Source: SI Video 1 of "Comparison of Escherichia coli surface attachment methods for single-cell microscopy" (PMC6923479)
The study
The authors fix E. coli to glass with different adhesives (poly-L-lysine, PEI, Cell-Tak, APTES) or hold them under an agarose pad, and measure growth, size, division and internal pH of single cells.

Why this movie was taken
It is the time lapse for one surface, to be compared with the same kind of movie on the others. Strain EK03 is K-12 MG1655 with a sticky-flagella mutation and a pHluorin plasmid; no fluorescence is shown here. Single phase-contrast panel, 100x objective: cells are dark with a white halo. Cells were grown at 37 °C, then filmed at 23 °C in a flow chamber with fresh medium (probably MM9) flowing at 4 µl/min. Images every 5 min according to the methods; no clock or scale bar.

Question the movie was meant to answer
How do cells on this surface behave over many hours, in growth, division and attachment?

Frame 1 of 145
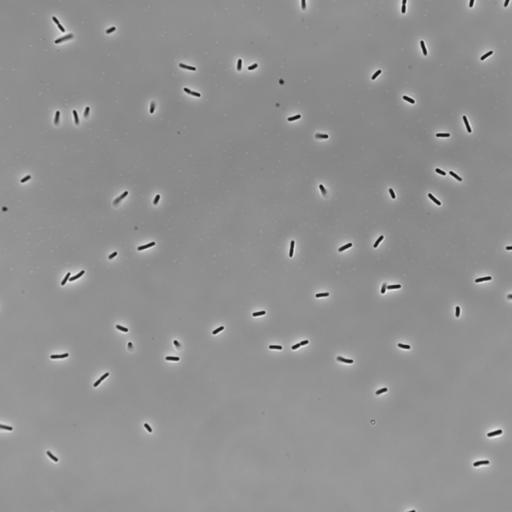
Each *E. coli* here is a self-contained growth unit. It takes up nutrients from the flowing medium, inserts new peptidoglycan along its side wall so that the rod lengthens at nearly constant width, and then divides when the FtsZ ring directs constriction at midcell. The adhesive sets up a conflict with this cycle, because a growing cell must slide or release part of its envelope from the glass, and its daughters must either find their own hold or be carried off. The surface is most likely poly-L-lysine adsorbed inside the chamber: the 10 h APTES movie is a separate, shorter file. This polycation binds the negatively charged outer membrane, but in other work MG1655 held poorly to it in every buffer tested, possibly because of its flagella and surface polysaccharides (PMC7138128). Here the sticky flagella may add tethers instead.

The population is sparse and unsynchronised, with about sixty mostly single cells ranging from short, probably newborn rods to longer ones, and a few pinched at midcell and close to separating. Nearly all are uniformly phase-dark, so their cytoplasm is dense and there is no sign of widespread lysis, though this alone does not prove they are growing. Most lie flat, but several have one sharp and one blurred end, so they are probably held by one pole and tilted up off the glass. Their free ends point in different directions, so the slow flow is not visibly aligning them. Having come from 37 °C to 23 °C, they should grow more slowly, but a single frame cannot show a rate.

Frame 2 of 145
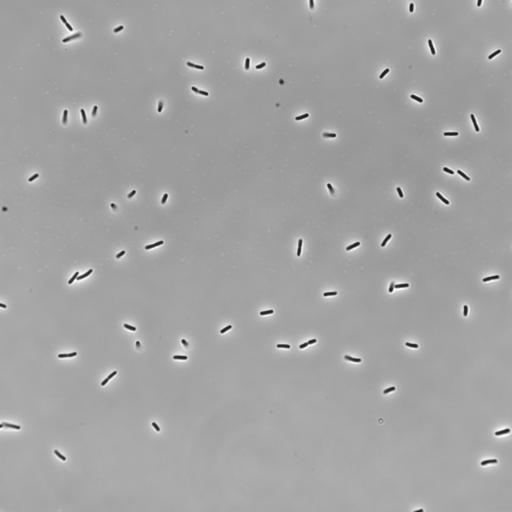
One cell completes division here, and its daughters show how attachment can be inherited unequally. In the first frame this long rod, left of centre, was sharp at one end and blurred at the other, so probably only one half was held to the glass. That half is now a short, sharp daughter still in place, while its sister lies about a cell length away, small and defocused. Septal peptidoglycan splitting and outer-membrane closure probably cut the last link, freeing the sister to swing or slide until a pole or sticky flagellum caught; the frames do not show which. Near the upper edge, a pinched pair is reduced to one short cell, so the other daughter may have been lost.

The other cells keep their relative positions and tilts (the shared displacement is stage drift), so attachment is mostly stable. Elongation over about 5 min is too small to measure at 23 °C.

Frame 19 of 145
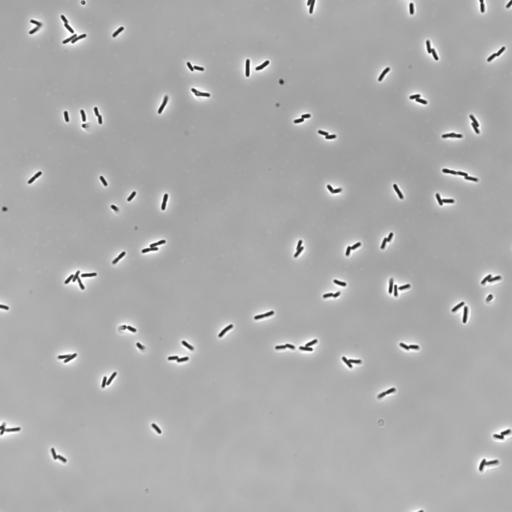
The population is growing and dividing on the surface, so attachment has not blocked the cell cycle. Undivided short rods, such as the upright one of the upper pair, lengthen by about half at nearly constant width. At 5 min per frame, this implies mass doubling in roughly 2-2.5 h, plausible for 23 °C. Many longer rods have divided, at scattered times.

Most sisters stay together but bend into a V or slide past each other in a zigzag, starting around septation. Outer ends often barely move, so the two halves are probably held separately by the surface. Once the rigid septal wall splits, continued elongation pushes the new poles sideways. Several tilted cells now lie flat, perhaps as new envelope meets the adhesive.

Retention is not complete: in the left-hand row of three, one rod is shorter, so a daughter was probably lost. Newcomers also settle, including one beside an undivided rod at right, so cell number overstates local growth.

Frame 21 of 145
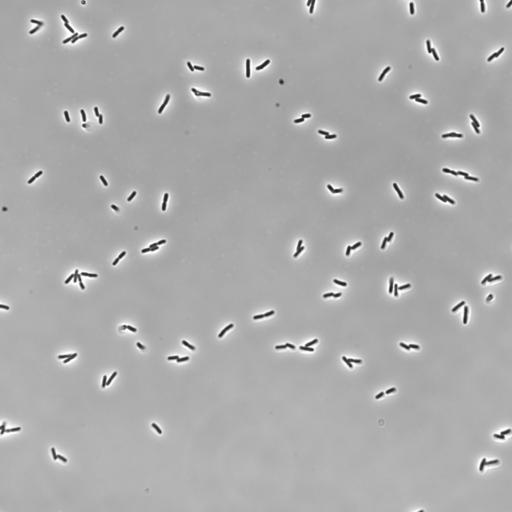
Septation is finishing in several cells, and two sister pairs show that daughters are held loosely enough to shift abruptly once their link changes. In the lower-right part of the field, a pinched rod becomes two short daughters with a clear gap within about one 5 min step, then stays that way. The lower daughter moves outward along the shared axis by more than growth could explain in this time. Septal splitting probably cut the last link, and rounding of the new poles, relaxation of stored stress or flow could have pushed it.

The V-shaped pair at right holds its angle for one step, then both sisters swing into a nearly parallel, staggered arrangement. Their outer ends hardly move while the inner poles slip, supporting separate attachments near the outer ends. A weak adhesive bond probably gave way under growth strain.

Several rods in the left half now have clearer midcell constrictions, including the lower rod of a side-by-side pair. No further cell loss is evident.

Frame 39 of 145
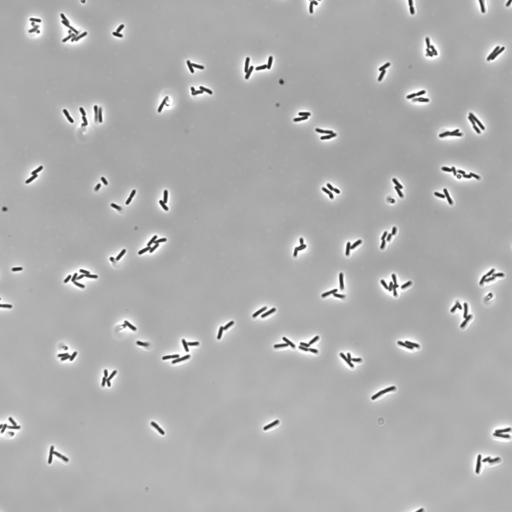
The population is moving from pairs into small families, so growth and division continue with most kin still held. Many first-generation sisters have divided again, giving groups of three or four. Growth now differs between neighbours on the same glass: a rod that settles at lower centre lengthens by half in 80 min, implying doubling near 2.3 h, while the lone rod at lower left of centre gains only a third in 100 min, nearer 4 h.

Holding is often local rather than along the whole rod. A rod right of centre keeps its angle until late, then rotates upright about a point near its middle, probably when growth, flow or a neighbour breaks its weaker contacts. The gapped lower-right sisters grow back into contact and now form one long, bent line about a quarter longer than the separated pair had spanned, so growth first fills the gap and then makes the outer ends slide outward. Other end-to-end pairs slip into side-by-side rows.

New rods settle lower centre and, late, at far left. Pale bodies also appear in two ways. One lands beside a pair whose two sisters both remain, so it probably arrived by flow. In a family at lower left, a dark daughter swings out from its sister and is pale within about 5 min, so it probably lifted onto one pole as it came free. A pale body within the right-hand chain could be another lifted daughter or a local lysed cell.

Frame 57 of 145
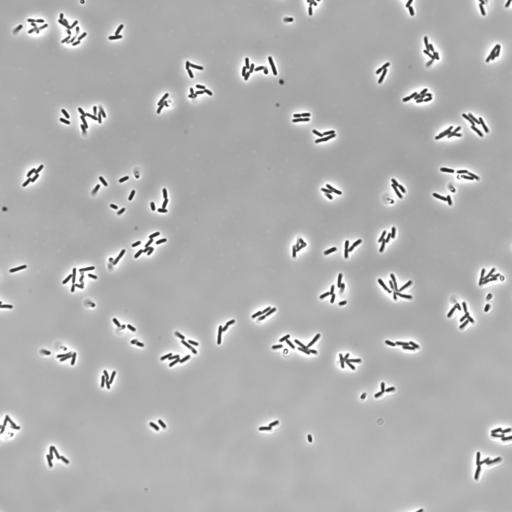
Division now often doubles as a test of attachment: it creates daughters with fewer adhesive contacts, and some slip free as they separate. The long bent line at lower right kinks, then breaks up abruptly into three splayed short rods, with a small dark body nearby that may be the fourth daughter caught by one pole. Left of centre, an undivided rod becomes two cells more than a cell length apart, so one was probably released and recaptured.

Where one daughter seems missing, a pale round body sometimes appears beside the family, as below the V-shaped pair at lower centre. This could be a daughter standing on its pole, out of focus, or a lysed cell; the pale body in the right-hand chain is equally ambiguous.

Growth continues. The undivided far-left rod lengthens by about three quarters in 90 min. The first fifth came within 15 min of landing and was probably partly flattening; the later gain of nearly half in 75 min suggests doubling near 2.3 h. About a dozen new, often blurred cells land in empty areas, probably shed elsewhere.

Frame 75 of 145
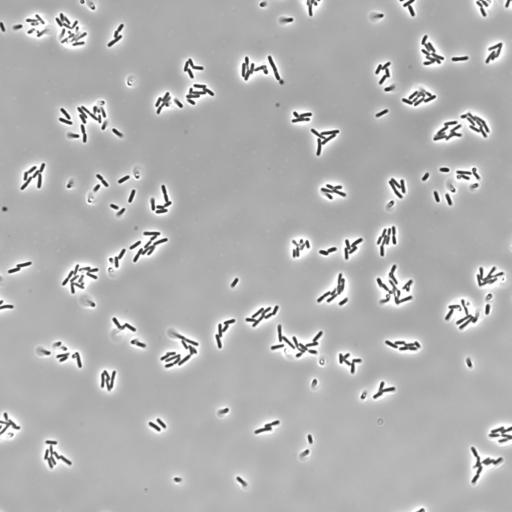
Growth now feeds a visible exchange of cells: families enlarge while loose daughters leave and others settle. Many groups gain members, and in the tight triangular family at centre right several sisters divide within about 30 min, as expected for kin of similar age. A short pair at right first swings apart, and one rod then halves within about 5 min, leaving two separate, shorter rods, so one daughter was probably lost. Nearly twenty new rods land in scattered gaps, mostly singly, which suits arrival by flow, though a few near families may be displaced daughters.

Holding near one end shows in a long upper-centre rod: its upper end stays put while the other extends, lengthening by about a third in 90 min. In a family at lower left of centre, one rod becomes partly blurred late, probably lifting at one end.

The pale body below the V-shaped pair at right becomes a streak, then a small rod lying flatter. It was therefore probably an intact, tilted daughter or newcomer rather than a lysed cell. Other pale rings remain ambiguous.

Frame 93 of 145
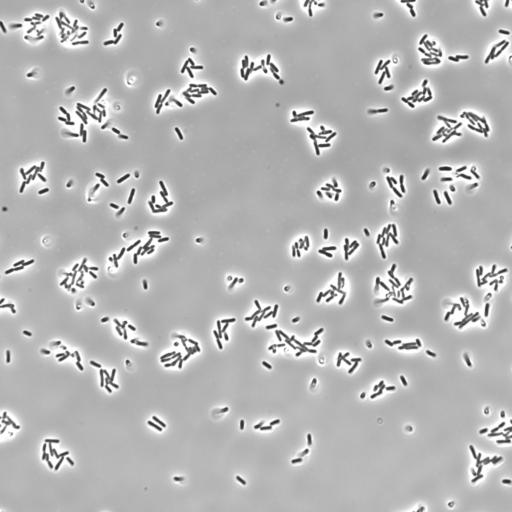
Recruitment from the flow now adds cells to empty glass faster than before, while the resident families keep dividing. Some twenty-five to thirty new cells have settled in about 90 min, against nearly twenty in the previous interval, and almost all stay once seen. Growing colonies upstream probably shed more daughters, so this rise need not mean that the adhesive is failing here.

The compact family right of centre divides within about 15 min early on, and its short daughters then spread outward. The triangular family below the upper three-rod group gains members as its outline breaks up. Growth strain probably shifts weakly held neighbours.

The two parallel rods at right stay undivided but grow unequally: one lengthens by about 40% and the other by only about 15%, implying doubling near 3 h and well over 6 h. Cells a few microns apart share the same medium and flow, so the difference probably lies in the cell or its hold on the glass. A rod above them turns and blurs at one end, so it probably peeled up from a polar hold. Nearby, a pale body becomes a compact dark cell, again suggesting tilt rather than lysis.

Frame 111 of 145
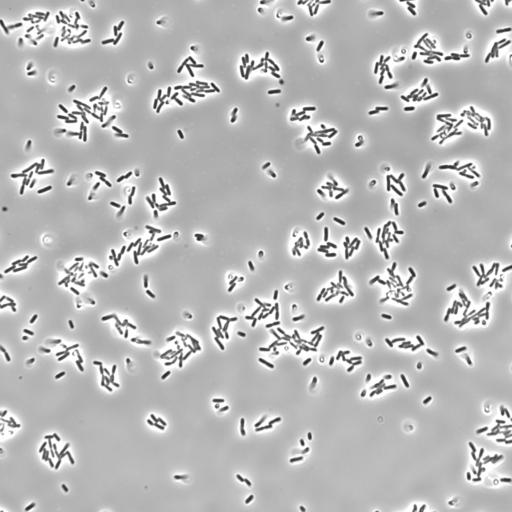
Growth and recruitment continue together, and daughters still tend to come loose at division. The two parallel rods at lower left, probably sisters, both divide within the interval and leave four short cells packed together, so here all the daughters are held. They took almost five hours to do so after their own birth, a slow cycle with a secure hold. In contrast, the lone rod below the branched family right of centre shortens abruptly about 50 min in and then stays put, so one daughter was probably carried away.

Growth stays uneven: of two undivided rods beside the small families right of centre, one lengthens by about half in 90 min and the other by about a third, implying doubling near 2.5 and 4 h.

About forty new cells or small pairs settle, many in open glass, so the adhesive still captures cells. The pale body above the right-hand cluster becomes two dark, flat rods within 5-10 min, so it was an intact cell that had completed division while tilted, or two cells together, not a lysed one. A blurred cell at the edge of an upper-central family has probably lifted at one pole as crowding strains its hold.

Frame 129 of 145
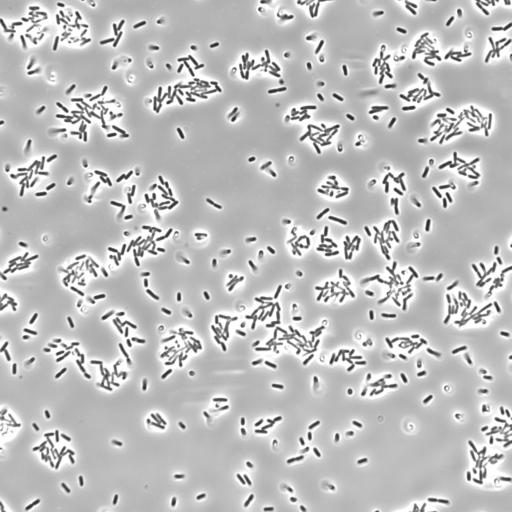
Settlement from the flow is now a large source of new cells on the glass, though division still adds more. Roughly seventy to ninety single cells or small pairs land in about 90 min, about twice the previous number, and many fill the open lower part of the field. The attached population gains nearly two hundred cells over the same time, so landings account for perhaps two fifths of the net gain. Faint parallel streaks beside the families in this frame are probably unattached cells carried past during the exposure, the most direct sign yet of a drifting supply. Growth upstream probably feeds it, so counting cells here would overstate local growth even more.

The recruits are viable: one that settles right of centre, in open space beside the families, lengthens by about a third within 85 min, implying doubling near 3 h. The two undivided rods above the central-right families gain half or a little more, doubling in about 2.2-2.6 h.

Neighbouring families now meet, as in the upper-right pair, while newcomers and growing members bridge gaps at lower left. Most families stay where they were founded, so growth and crowding have not caused wholesale detachment.

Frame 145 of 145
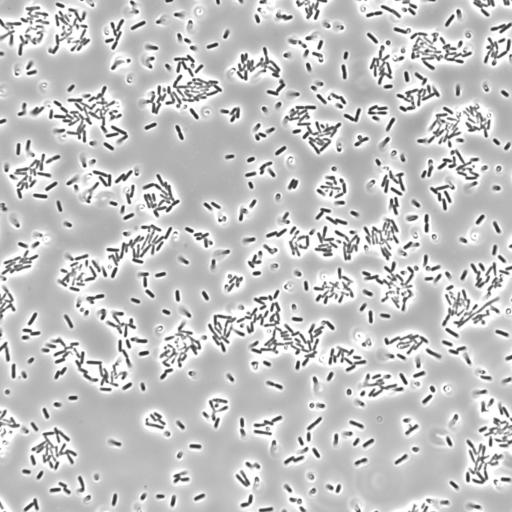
Growth, division and recapture are still running together after 12 h. The two undivided rods followed above the central-right families both divide, one about 20-30 min in and the other soon after. Each pair stays put but kinks at the new poles, so daughters are again held separately by the glass. A lone rod in open glass to the left of them splits within about 5 min into two short sisters with a gap, both retained, and they later slide toward lying side by side. The small parallel group below the two rods breaks into short cells at about the same time, as expected for kin of similar age.

About a hundred more cells settle throughout, densest in the gaps among the central and upper-right families, several of which are now almost continuous.

The largest families hold roughly thirty cells or more, about what five doublings of 2.5 h would give if most daughters stayed, though merging and recruits inflate them. They are the exception: total cell area on the glass has risen about elevenfold, only three and a half doublings in 12 h even with hundreds of landings counted in. Either many daughters left or many cells grew more slowly than the rods followed here, and probably both. The surface therefore permits sustained growth but holds imperfectly, making lineages harder to follow.

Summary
*E. coli* rods lengthen at nearly constant width, divide at midcell and, on this surface, must keep or remake their adhesive contacts each cycle. About sixty sparse cells started the movie. By 1 h 40 min most had divided, and many sister pairs kinked or slid past each other while their outer ends stayed put, so the glass probably holds the two halves separately. By 4 h 40 min many families had three to six or more members. Some daughters disappeared or moved abruptly at separation, suggesting that division exposes weak attachment. The better-growing rods doubled in about 2-2.7 h from start to end, close to the 157 min the paper's supplement lists for *E. coli* in minimal medium at 23 °C. Others took 4 h or more; isolated rods late in the movie had a median near 4 h. Total cell area rose about elevenfold in 12 h, a net doubling of about 3.7 h. New cells appeared from about 30 min, and landings rose from fewer than ten per 90 min at first to nearly twenty around 6 h and seventy to ninety by 10 h 40 min. At 12 h neighbouring families were merging and the largest held thirty cells or more.

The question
The movie answers this partly. The surface is almost certainly poly-L-lysine applied in the chamber: this is the second of seven numbered movies, and the first, with 121 frames, is the 10 h APTES one. Growth and division are clear: cells continue both to the end, with single rods becoming pairs (frame 21), small families (57) and crowded groups (111, 145). Attachment is stable for most families but imperfect for individuals: daughters separate or go missing at division (frames 2 and 57), cells tilt or lift at one pole, and newcomers settle in open glass (93–145). Cell counts therefore do not measure local growth, and lineages become hard to follow after frame 111. The study's other movies help: under the gel pad almost no cells arrive and families stay compact, on rinsed poly-L-lysine cells also arrive in rising numbers, and on APTES the number attached hardly increases. One field per surface cannot rank them, and no movie of this kind shows internal pH.

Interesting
1. Settlement rose about threefold in 3 h (roughly 27, 40, then 80 per 90 min), faster than the attached population grew. Attached cells may be shedding more daughters, or settled cells may aid capture. Fairly sure of the rise, since the gel pad shows almost none, but unsure of its cause; a few counted landings may be displaced local daughters. Test by counting cells in inflow and outflow, and by comparing strains with and without sticky flagella.

2. Families differ greatly in yield, and slow growth explains at least one case. One rod at lower left of centre, present from the start, first divides at about 3.6 h and its two daughters only at about 8.3 h, with none seen lost, leaving about six cells at the end against thirty in the largest families. Neighbouring parallel rods can also differ, by 40% and 15% in 90 min. The slow growth is clear; whether it reflects envelope stress, a tighter hold or an inherited state is not. Test by tracking elongation with an envelope-stress reporter.

3. Several pale, ring-like bodies became dark, flat rods, one of them turning into two dark rods within 10 min, and a dark daughter turned pale within 5 min of separating. Some pale bodies were therefore intact cells held by one pole, and counting them as dead would be wrong. Fairly sure for those few, unsure for others. Test with z-stacks and propidium iodide.

